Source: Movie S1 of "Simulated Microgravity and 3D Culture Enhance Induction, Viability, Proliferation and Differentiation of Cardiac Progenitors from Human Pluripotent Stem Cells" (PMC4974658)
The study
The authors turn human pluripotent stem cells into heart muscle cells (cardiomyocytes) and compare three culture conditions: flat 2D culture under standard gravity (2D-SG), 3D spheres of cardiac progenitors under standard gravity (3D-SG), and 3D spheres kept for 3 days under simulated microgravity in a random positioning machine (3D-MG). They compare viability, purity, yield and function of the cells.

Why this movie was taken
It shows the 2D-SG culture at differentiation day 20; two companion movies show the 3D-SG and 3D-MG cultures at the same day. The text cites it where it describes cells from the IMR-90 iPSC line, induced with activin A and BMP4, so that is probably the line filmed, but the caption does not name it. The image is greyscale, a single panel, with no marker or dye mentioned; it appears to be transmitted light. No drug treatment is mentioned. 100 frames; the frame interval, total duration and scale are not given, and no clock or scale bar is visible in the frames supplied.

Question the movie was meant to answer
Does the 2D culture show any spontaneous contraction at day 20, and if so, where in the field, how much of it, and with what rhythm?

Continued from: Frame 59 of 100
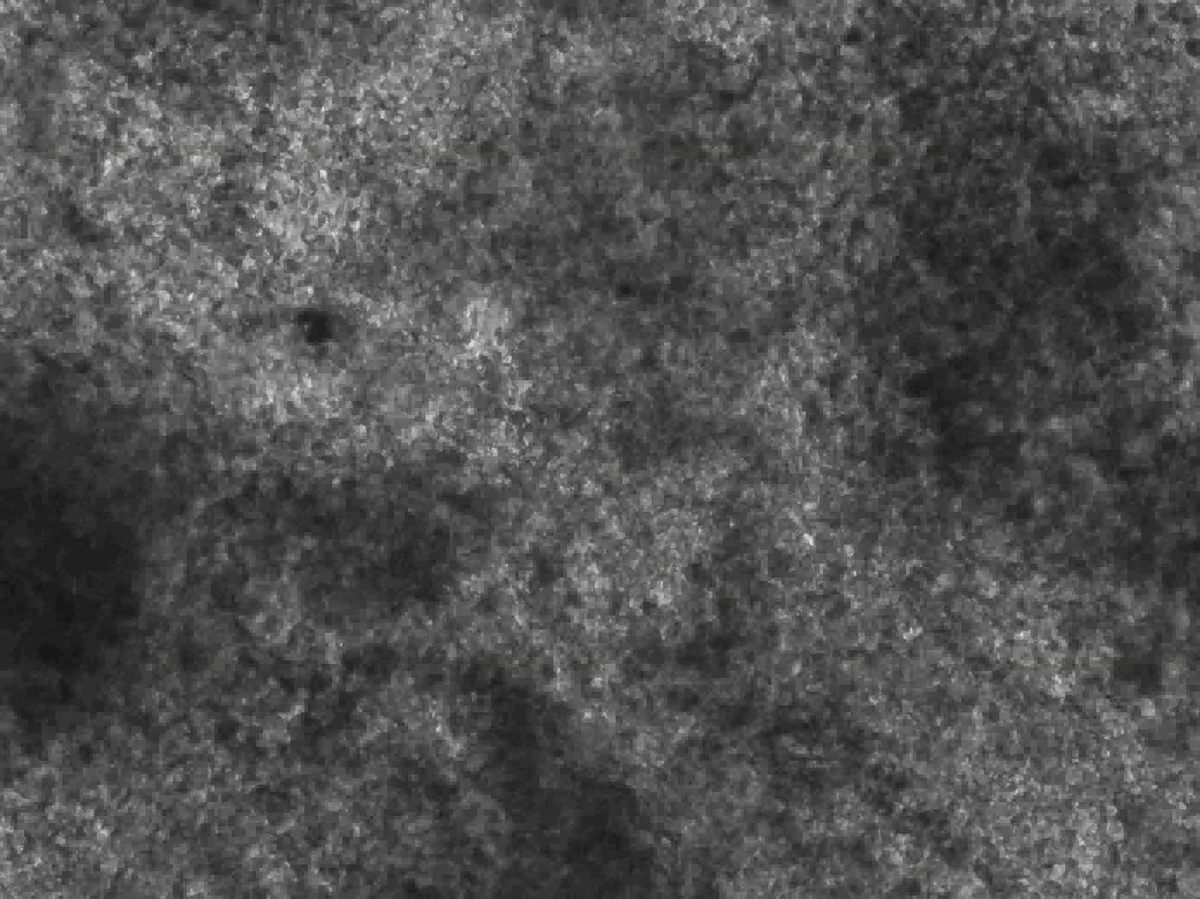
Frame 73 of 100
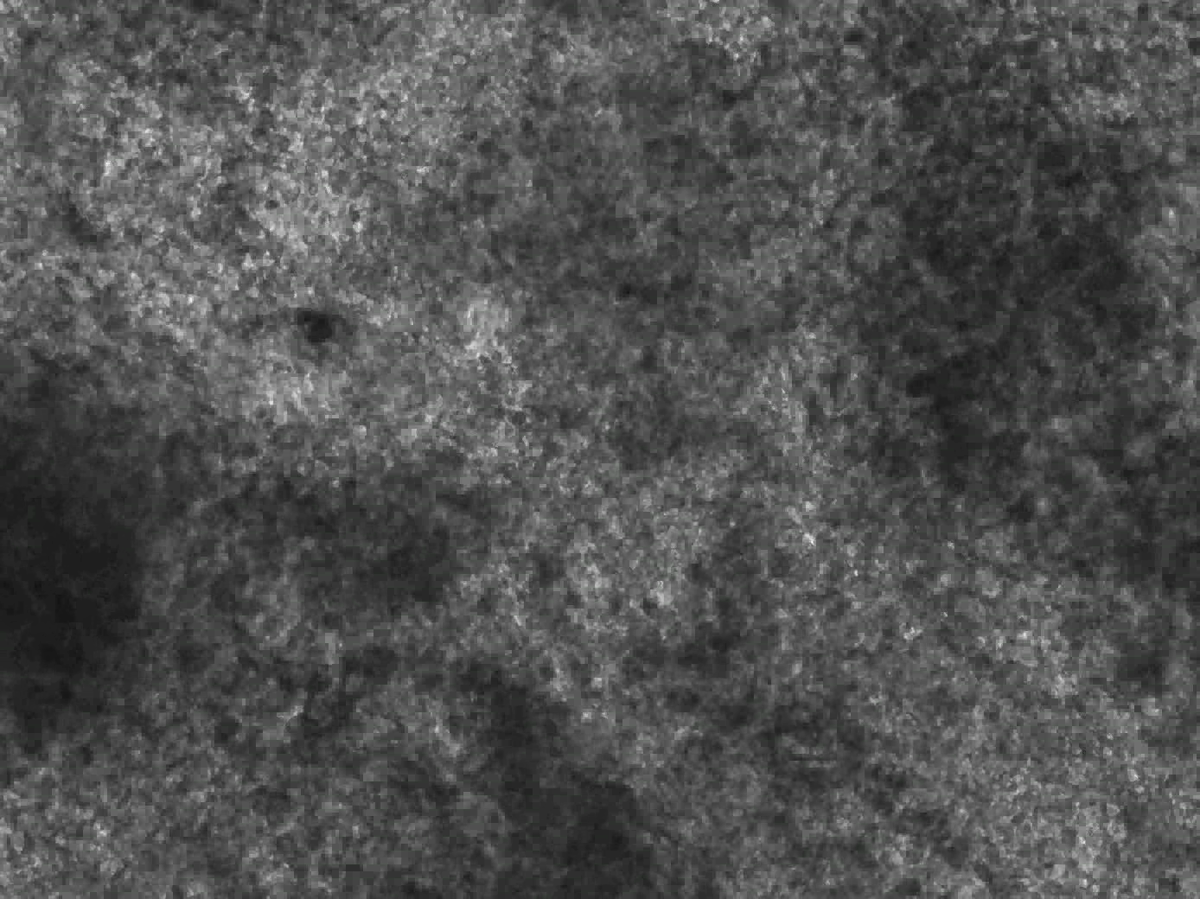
The culture delivers another full beat at frames 65–67 and starts the next at frame 73. The first is centred 8.3 frames after the frame 57–58 beat. At frame 66 the whole layer is at full displacement: the bright landmark is pulled toward the opposite patch, the tip of that patch's dark core blurs as it moves, and the nearer thick patch shifts toward the field centre. At frame 67 about 40% of the displacement remains overall, a third around the opposite patch but nearly four fifths around the dark body. By frame 68 most of it is gone, and the tissue rests from frame 69 to 72.

At frame 73 the next contraction is under way, and the order is the same: the opposite patch has covered about two fifths of its travel while the tissue around the dark body has covered about one sixth. Onset and release are both delayed there, which favours later activation over slower relaxation alone. A calcium transient triggered by an impulse arriving from the opposite patch's side would explain it; passive transmission of the pull could add to the delay.

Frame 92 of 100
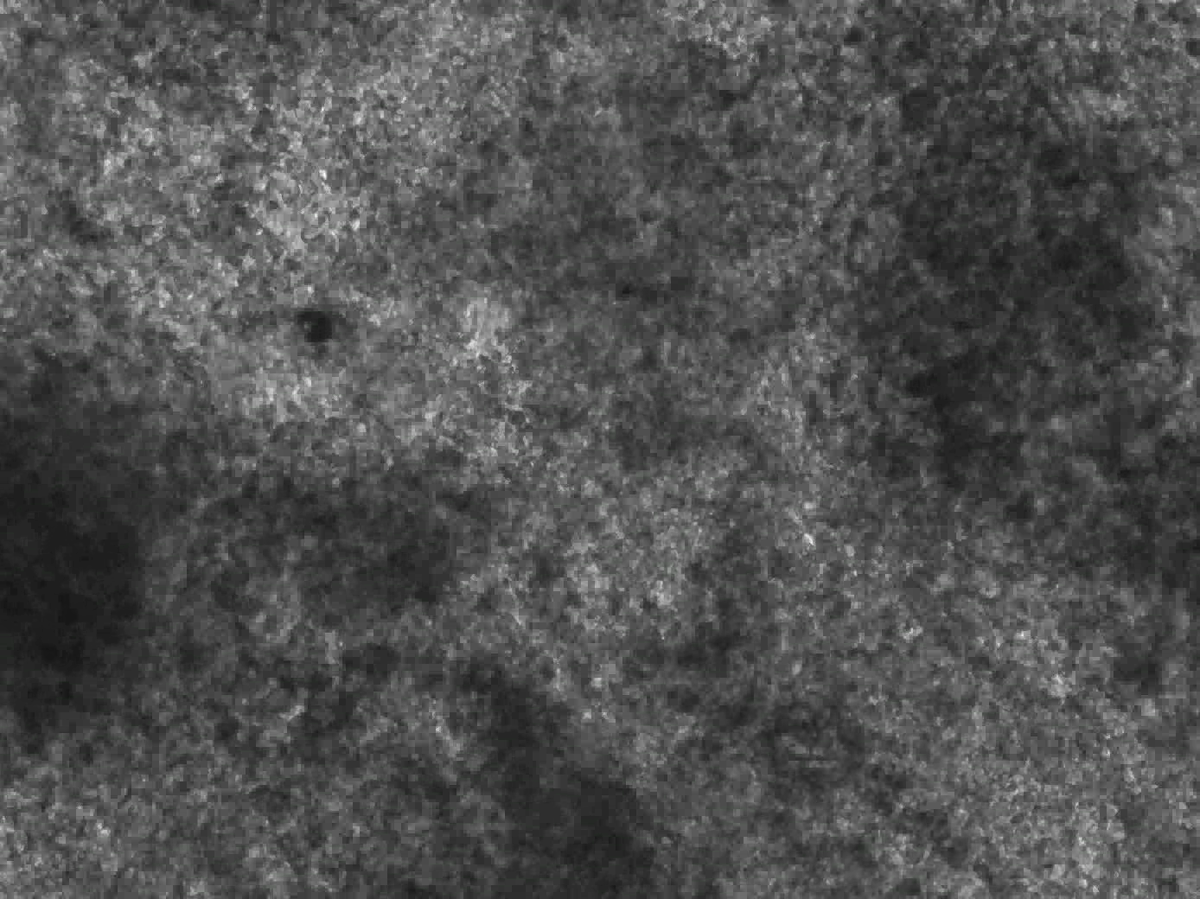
The culture keeps beating at the same pace and strength, with three contractions here: frames 73–75, 82–83 and 90–92. Their centres are 8.2, 8.3 and 8.3 frames after the beats before them, so calcium release and reuptake are essentially complete before each new impulse. Peak displacement is as large as in the earlier beats, and the pattern is the same, with no sign of fatigue, recruitment or spread. The layer rests between beats, for example from frames 86 to 89.

In the last of these beats the bright landmark is pulled toward the opposite patch at frame 90, the oval detail at the patch margin disappears, and the whole field is at full displacement at frame 91. At frame 92 about a third of the displacement is left overall: roughly a quarter around the opposite patch but two thirds around the dark body. The dark body is slightly compacted only at full contraction, in frame 91, and has regained its resting size by frame 92. It is therefore squeezed or tilted passively with the beat; whether it contains muscle cannot be told.

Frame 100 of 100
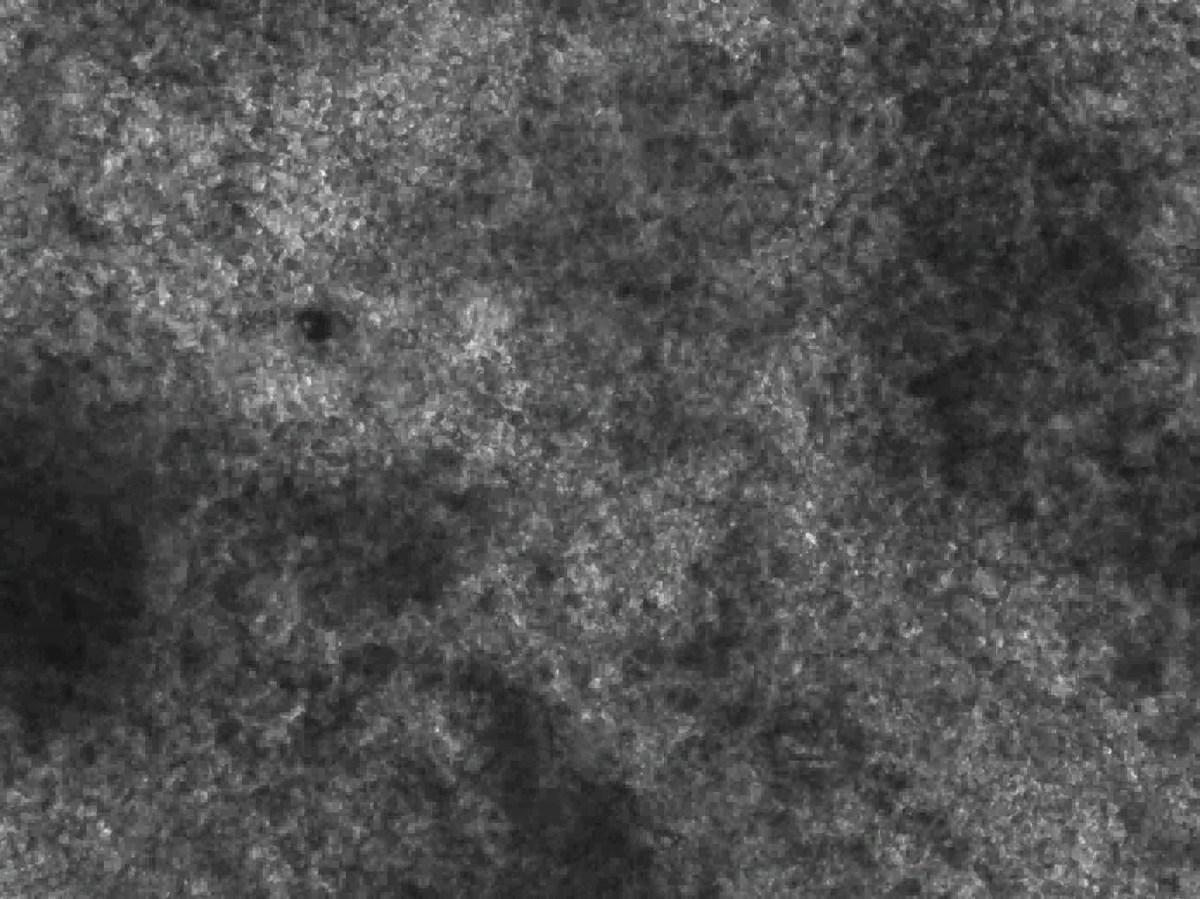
The culture ends the movie in the middle of another full beat. The previous contraction has settled by frame 94 and the layer rests through frame 97. At frame 98 the tissue is about halfway into the next shortening, the opposite patch again ahead of the tissue around the dark body. At frame 99 the displacement peaks, with more than nine in ten sampled regions moved, and at frame 100 the landmark and the opposite patch are about halfway back while the surroundings of the dark body remain almost fully displaced. The onset comes eight frames after that of frame 90, on time for a steady pacemaker.

The 2D layer therefore contains spontaneously beating muscle whose contraction is coupled across the whole field seen here, with one rhythm and a repeatable order. The movement is modest, up to about a quarter of the dark body's width, but it is not confined to one patch. Which cells shorten and which are carried along cannot be decided from position alone, and the true rate remains unknown without the frame interval.

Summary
This day-20 layer beats spontaneously, as a coupled sheet and with a steady rhythm. From other work, pacemaker depolarization admits calcium, stored calcium release shortens the sarcomeres, and calcium reuptake lets them relax. The movie opens on the last of a relaxation, rests through frames 4–6, then shows twelve contractions starting near frames 7, 15, 24, 32, 40, 48, 57, 65, 73, 81–82, 90 and 98. In each, over nine in ten sampled regions move. Both thick patches shift by about a quarter of the dark body's width, the one nearest the dark body toward the field centre and the opposite one toward the margin behind it, and the lighter tissue between is stretched by about 4%. Shortening takes about one and a half frames and most relaxation about two more, followed by a slow elastic creep. The layer returns to the same layout each time, and neither the rhythm nor the strength declines before the record ends in the twelfth beat.

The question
Largely answered. The 2D culture contracts spontaneously at day 20, and it does so across the whole field. Different regions move in different directions and keep their detail, which excludes dish movement and a compression refresh, though compression may alter fine texture. Typical peak displacement is about an eighth of the dark body's width, and least along a band where opposing pulls cancel. The rhythm is regular, one beat every 8.26 frames with intervals varying by about 0.1 frame, and no beat is dropped. Beats per minute and true distances cannot be given without the frame interval and scale. The movie cannot identify the beating cells or alone compare 2D with 3D.

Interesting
First, activation has a fixed direction. In all twelve beats the tissue around the opposite patch leads, and that around the dark body starts and lets go later, by roughly half a frame. A pacemaking region on the opposite patch's side, or beyond the field, would explain this; in other iPSC cardiomyocyte sheets, spontaneous excitation from one region spread unidirectionally and produced synchronous movement (PMC7511828). I am confident of the lag, less of its cause, since a slowly transmitted pull could mimic it. Voltage or calcium mapping would separate them.

Second, the sheet is a tug-of-war. Roughly half the field shortens and two fifths stretches at each peak, in nearly the same map every beat. The stretched zone could be rich in non-muscle cells, or be muscle overpowered by stronger neighbours; a passively stretched centre has been proposed for similar sheets (PMC7511828). Confidence in the map is high, in its cell make-up low. Troponin T staining of the same field would test it.

Third, the regularity, with intervals constant to about 1%, suggests one dominant pacemaker captures the visible field. External pacing is not mentioned but would look the same. An HCN-channel blocker such as ivabradine should slow an intrinsic rhythm that depends on HCN current, and blebbistatin should abolish the movement while leaving the calcium rhythm.

